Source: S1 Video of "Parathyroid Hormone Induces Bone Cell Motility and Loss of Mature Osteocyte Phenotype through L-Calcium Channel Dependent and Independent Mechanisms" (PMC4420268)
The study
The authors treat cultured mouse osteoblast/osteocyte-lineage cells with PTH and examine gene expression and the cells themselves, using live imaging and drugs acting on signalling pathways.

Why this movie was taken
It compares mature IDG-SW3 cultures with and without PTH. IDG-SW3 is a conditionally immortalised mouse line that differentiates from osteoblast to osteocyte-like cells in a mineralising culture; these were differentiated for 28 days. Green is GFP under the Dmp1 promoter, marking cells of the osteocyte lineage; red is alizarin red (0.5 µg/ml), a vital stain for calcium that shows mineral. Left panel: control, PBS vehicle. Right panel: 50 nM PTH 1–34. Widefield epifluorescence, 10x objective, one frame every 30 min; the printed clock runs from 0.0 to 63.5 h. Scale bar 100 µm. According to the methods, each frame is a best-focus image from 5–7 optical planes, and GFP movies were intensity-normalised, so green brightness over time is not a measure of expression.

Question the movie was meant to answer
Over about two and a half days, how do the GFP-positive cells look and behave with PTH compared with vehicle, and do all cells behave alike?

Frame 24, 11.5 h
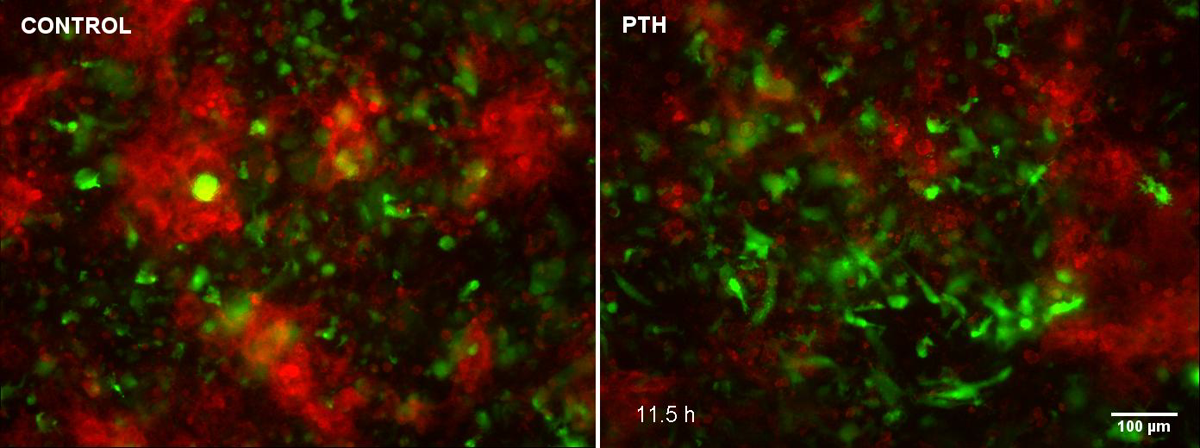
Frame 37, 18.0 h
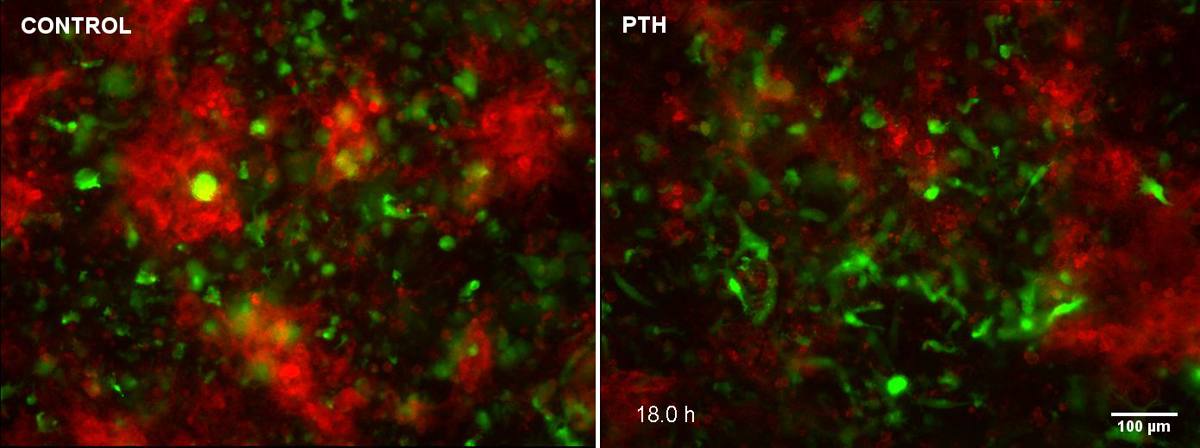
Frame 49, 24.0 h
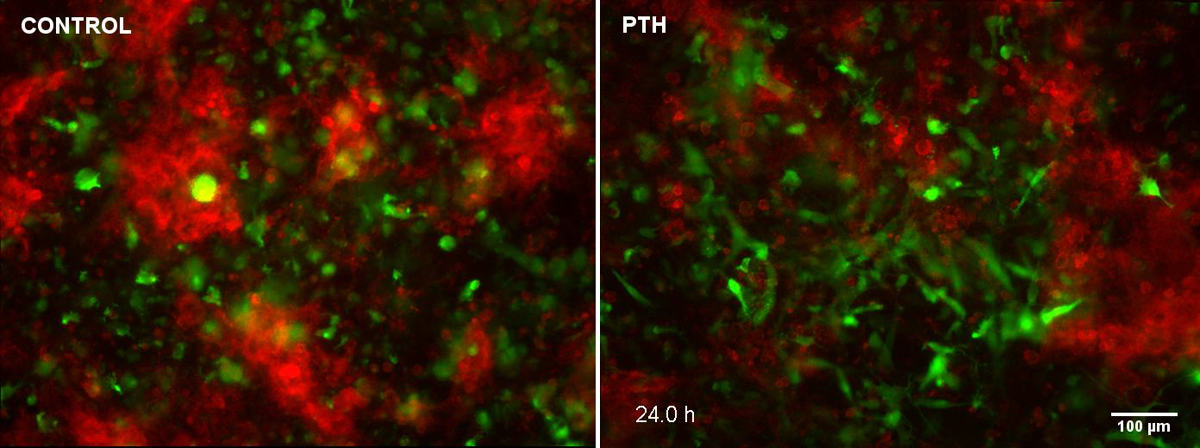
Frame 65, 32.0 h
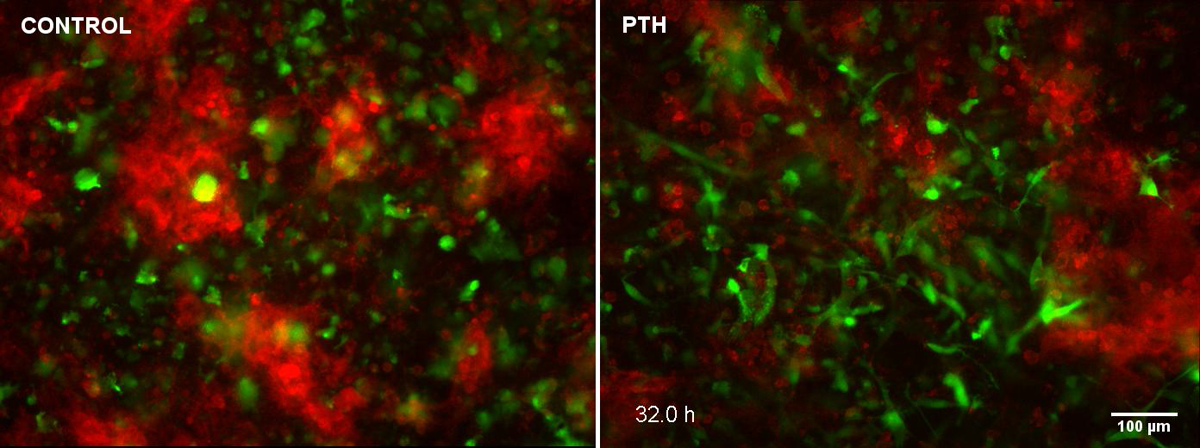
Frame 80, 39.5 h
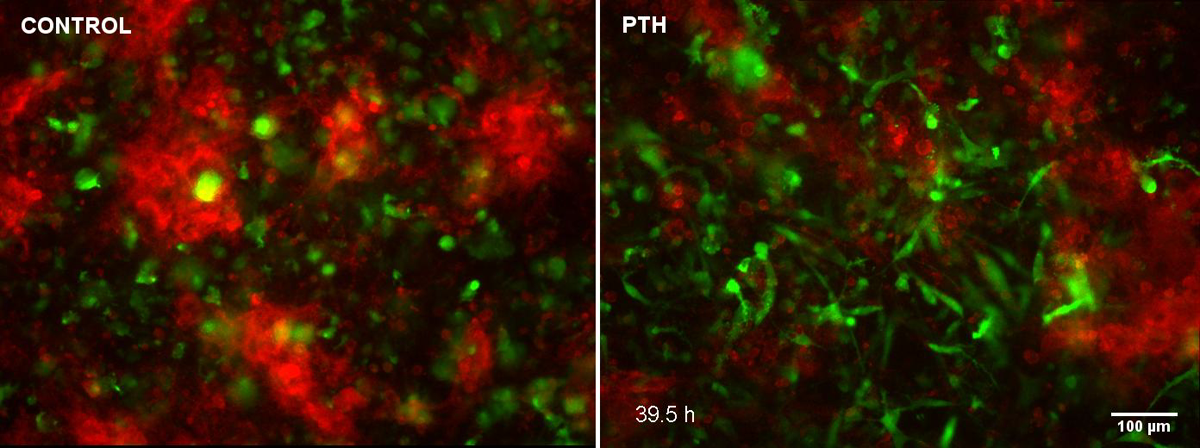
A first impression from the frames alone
A thin process is held near an alizarin ring for about 1.5 days before the cell body moves along it. Seen: a compact cell extends a thin process at about 10.5-11.5 h, ending at or near a cell-sized alizarin ring. The tip stays there to about 47.5 h while the body hardly moves. From 50.5 to 52.5 h GFP redistributes into a compact bright bead along the process line, with thin extensions, and by 59.5-63.5 h it is a small round bead with a tail. Inference: a long-lived dendrite-like process may anchor the cell and later serve as its track, so dendrite formation and migration would be two stages of one programme. The bead could instead be a dying, condensing cell.

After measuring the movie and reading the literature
A held cell lets go, then shifts forward
In a hormone-treated bone-cell culture, one cell keeps a thin arm in place for about a day and a half, then loses its opposite tail within half an hour while its contents shift about 36 µm along that arm into a small bright bead; none of the four other cells followed showed the whole sequence.

The event is real in one cell; what could not be shown comes first. There is no nuclear label, 3D stack, viability dye or tail-cutting experiment, so nuclear movement, survival and cause are untested. A count of similar events did not generalise it: of 53 automatic hold-and-release events under PTH, only this cell clearly shows the sequence, and 0 of 12 in control.

What is seen: a compact GFP cell at a mineral edge grows a thin process from about 9.5-10 h, which passes a cell-sized alizarin ring by about 13-14 h. Beside the ring it stays within about 6 µm for roughly 36 h. This is a bend rather than a held tip, because a faint extension later continues beyond it. The cell also has an opposite tail in the mineral patch, which the first reader missed. The tail is present at 50.0 h and gone at 50.5 h. Over the next hours signal leaves the rear and fills the old process, the centroid advances about 36 µm in two steps, and a bright bead forms beside the ring. Drift, duplicate frames and a focus jump do not explain it.

So the process did serve as the path in this cell. Two parts of the first interpretation fail or weaken. The ring is not shown to be an anchor: 17-49% of straight paths from the body would pass as near a red spot. And a held process does not guarantee movement: another S1 cell held one for about 20 h, lost it and rounded in place, and a third shortened its filled process without leaving. Of five cells followed, one shows the full sequence and two show parts of it.

The order suggests that the tail's release freed the cell, but a small forward rise in signal over 46.5-50.0 h precedes it, so forward pull tearing the tail away is equally possible. Death or condensation also stays open: the bead is compact and clipped, summed signal drops 31%, and the far process shortens at the end. One rounded S3 bead did extend again, so beads are not always dead cells.

The source reports elongation, motility and immobile cells as populations, and Fig 3 gives end-point shapes and mean velocity. The nearest paper I opened describes leading-process extension then body movement in neurons. What remains new is a single example in a PTH-treated bone cell: a new case of a known kind, of modest interest.

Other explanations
1. Dying or condensing cell (about 25%; may coexist with the shift). For: small saturated bead, 31% loss of summed signal, distal process shortens over 60-63.5 h. Against: two-step forward transfer, continuous process, no visible fragmentation; in S3 a bright rounded bead (37-42 h) sends out a process at 43-45 h, one example. No viability stain.
2. A second cell at the ring (about 7%). For: bead and rear lump are separate bright spots at 51.5-56 h. Against: they are joined by a bridge and forward gain accompanies rear loss.
3. Focus or display artefact (about 3%). Against: no jump in sharpness or frame difference, stable ring.
4. Forward pull or flow starts first and tears the tail off (an alternative order within the leading explanation, not excluded). For: process signal rises before the tail is lost. Against: most of the transfer comes after.
Ring as anchor: not supported. Bead and bend are 9-11 µm from the ring centre, but 17-49% of directions from the body pass within 10 µm of some red spot; one cell, chosen after the fact.
Long-held process as a predictor of movement: contradicted by S1 (1150,190).

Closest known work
Nearest opened: PMC7490296 (passages): bipolar neurons extend a leading process, then translocate the soma by process tension plus reduced rear adhesion. Same two-step logic. Left as new: one example in a PTH-treated Dmp1-GFP bone cell, with a ~36 h wait and a mineral-side tail.
PMC4420268 (source; passages and figures opened): same cells, elongation and motility as populations; no step sequence in what I read.
PMC6863396 (passages opened): active rear retraction of cancer cells in 3D matrix, elongation when retraction fails; no long-held front process in those passages.
PMC3765403 (passages opened): time-lapse of Dmp1Cre-labelled cells moving within and out of bone chips; no PTH or process-led sequence in those passages.
PMC6759523 (passages opened): bone cells becoming trapped in collagen, the reverse direction.
PMC11790904 and PMC6627020: search openings only, not opened; membrane tension in somal translocation, and stepwise passage of pores.

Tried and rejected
- Ring anchor tested against chance: not supported.
- Hold-and-release detector: looked PTH-enriched (53 v 12), but on viewing all events only 1 of 53 clearly showed the sequence; E11-deficient PTH cells and PTH + diltiazem also give events (61 and 16), and cell number was not corrected. Rejected as support.
- Order test: main shift after tail loss, but a small forward rise before it, so a rear trigger is not shown.
- Contiguous-tip tracker failed before 24 h (background window overlapped the body); replaced by ridge onset at fixed heights.
- GFP brightness over time was not used for expression or viability.

